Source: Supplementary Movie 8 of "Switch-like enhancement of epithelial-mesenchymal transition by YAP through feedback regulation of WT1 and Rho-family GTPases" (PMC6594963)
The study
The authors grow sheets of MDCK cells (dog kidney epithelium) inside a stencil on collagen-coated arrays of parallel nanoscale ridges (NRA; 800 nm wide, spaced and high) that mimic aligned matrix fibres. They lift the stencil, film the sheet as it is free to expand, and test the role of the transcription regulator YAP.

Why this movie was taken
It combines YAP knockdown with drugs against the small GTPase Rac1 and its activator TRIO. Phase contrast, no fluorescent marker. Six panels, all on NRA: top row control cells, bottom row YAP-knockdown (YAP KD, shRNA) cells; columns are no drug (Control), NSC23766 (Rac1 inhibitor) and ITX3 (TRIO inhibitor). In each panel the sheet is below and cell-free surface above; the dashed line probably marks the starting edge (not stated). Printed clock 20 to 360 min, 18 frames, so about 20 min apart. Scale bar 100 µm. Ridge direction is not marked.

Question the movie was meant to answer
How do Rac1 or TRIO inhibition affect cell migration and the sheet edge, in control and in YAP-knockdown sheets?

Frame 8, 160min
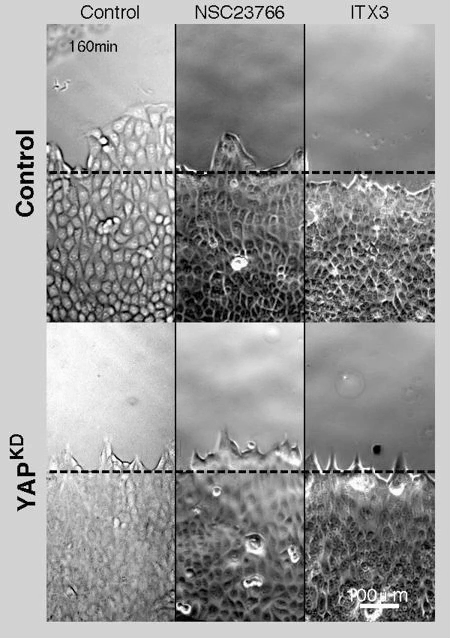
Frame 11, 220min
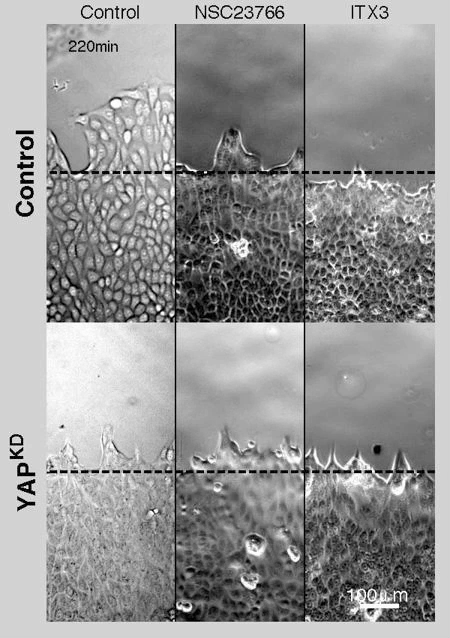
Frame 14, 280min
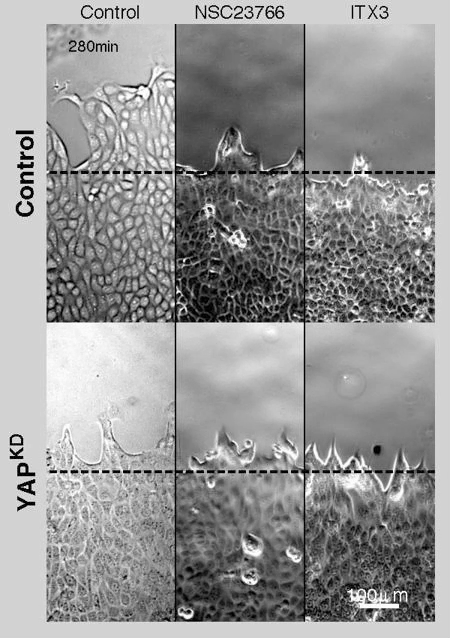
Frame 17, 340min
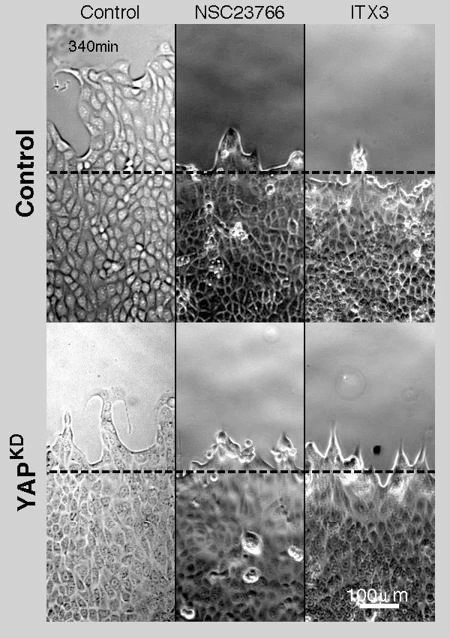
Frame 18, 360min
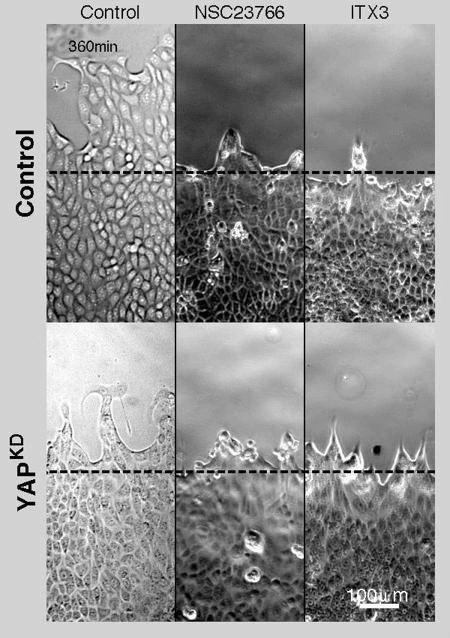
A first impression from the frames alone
Followers keep flowing toward an edge that has stopped, which should crowd the cells. Seen: after about 160 min the main wedge gains only about 10 µm and the edge between wedges stays at the line. The bright cluster deep in the sheet still moves roughly 50 µm toward the edge between about 160 and 360 min. A small rounded cell near the line moves forward until about 200 min and then almost stops. Inference: the rows converge on a blocked boundary, so cells should be compressed, piled up or funnelled into the wedge. NSC23766 may therefore uncouple edge protrusion from interior movement, with interior cells crawling or relaxing rather than being pulled by leaders. Caveat: the cluster may sit loosely on top of the sheet.

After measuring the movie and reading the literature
Stretched cell sheet shortens again after edge stalls
In one film of a kidney-cell sheet given a Rac1-blocking drug, the edge ran forward, stretched the cells behind it and stopped, while cells further back kept coming and undid the stretch, with at most slight crowding.

What could not be tested comes first: no forces, cell height, replicate field or undrugged sheet with a blocked edge is available. The motion below is seen in one sheet; its cause is inferred.

A freed epithelial sheet usually moves from its edge inward. The first reader saw that, in the control sheet given the Rac1 inhibitor NSC23766, deep material kept coming after the edge had stopped, and inferred crowding and uncoupling of edge from interior.

The motion is real. The wedge tip advances about 100 µm by 160 min and at most 15 µm more. Tracking cell outlines, not the bright cluster, shows near-edge rows faster before the stall (2.5 against 1.4 px/frame) and deep rows faster from 160 to 260 min (1.8 against 0.75). Rows 215-255 µm back move 35 µm more; the cluster moves 83 µm, so it does slip over the cells.

Convergence is confirmed but strong crowding is not. All four bands tracked shorten after the stall, the main one from 1.15 to 1.035 of its starting length, and none falls below its start. With sideways narrowing included, area falls from about 1.06 to 0.96-1.01, so two of three boxes end 4% below start. Counts rise 6-17% from the stretched state and end between -7% and +7% of the start. Slight net compression is therefore possible; height is unknown.

The best reading is stretch followed by delayed shortening. Rows to about 230 µm back move on average 50 min later than the near-edge row. Against it, the lag shrinks again deeper, and deep rows were already moving before the stall. Crawling and recoil cannot be separated.

The course repeats poorly: stretch then shortening in two of five NSC23766 sheets, the second with a moving front, and one ITX3 sheet also does it; four of five no-drug sheets stay stretched. Deep rows outpace near-edge rows at some time in four of five NSC23766 sheets and none of five no-drug sheets, counted after the fact and with one poor-quality sheet. That favours a drug effect on the margin as a rival, but two control ITX3 sheets do so too, and drug and stall are confounded.

The paper plots flat speed-depth curves under NSC23766 (Suppl. Fig. 14; Fig. 6e), so part is printed; no time course was found. Backward velocity and density waves with followers polarized by pulling are known in MDCK sheets (PMC5990758). This is a new case of a known kind, of modest interest.

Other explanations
1. NSC23766 slows the margin more than the interior (about 25%). FOR: deep rows outpace near-edge rows by >0.1 px/frame in at least one time window in 4 of 5 NSC23766 sheets and 0 of 5 no-drug sheets (post hoc, one of the 4 is low-confidence); flat speed-depth curves in Suppl. Fig. 14 and Fig. 6e. AGAINST: YAP-KD+NSC does not show it; 2 of 3 ITX3 control/KD windows sets aside, Movie 8 and Movie 9 control+ITX3 also exceed it in a window; drug and stall are confounded; here the interior also slows.
2. Piling up or funnelling into the wedge (about 5-10%). FOR: rows converge; density rises 6-17% after the stretch in 3 of 3 count settings; 2 of 3 boxes end 4% below starting area; some bright round cells appear after f13. AGAINST: no length below start in 4 of 4 bands; width narrows mainly before the stall (to 0.937-0.951 at f8, 0.944-0.970 at f18). Height is untested.
3. Stage drift or focus change (<5%). AGAINST: stalled edge stays put while rows behind move; length ignores uniform drift. Jitter of about 1 px/frame is possible.
4. Loose debris only: rejected, cell outlines move too.

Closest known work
PMC5990758 (opened in passages), nearest: MDCK on strips, backward velocity and density waves in opposite phase, and a model in which advancing cells pull followers that then become polarized. Same: delayed follower motion with density change. Differs: CK666 (Arp2/3), which damps waves, not a Rac1 inhibitor; no stalled front. Left as new: only the course in one NSC23766 sheet on ridges, with a stalled front.
PMC4109844 (opened in passages): backward acceleration/stretch waves in DA3 cells with HGF/SF; directionality and coordination waves also in MDCK. No Rac1 inhibition or stall.
PMC6110746, PMC4149355, PMC13404738 (abstracts only): followers' forces and leaders; Rac1 inhibition in folding MDCK sheets; tissue extension-contraction in gap closure.

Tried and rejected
Bright cluster as tissue speed: moves 83 µm against 34-35 µm for cells. First edge tracker failed on background, replaced. Counts in a moving band disagree with smoothing (118 to 133, 106 to 113, 99 to 90), so counts are a rough bound; the counter follows synthetic 10-20% stretch in direction. Sideways strain: a check gave -0.0033 and -0.0036 per frame before and after the stall and failed for f13-18; a check's coarser grid differed; the tracked boxes replace both. Clear reversal from near-faster to deep-faster: 2 of 14 sheets, both NSC23766 (Movie 8 control; Movie 10 Merlin-KD late), with Movie 9 control+ITX3 marginal (1.06/1.00 to 0.90/1.06).

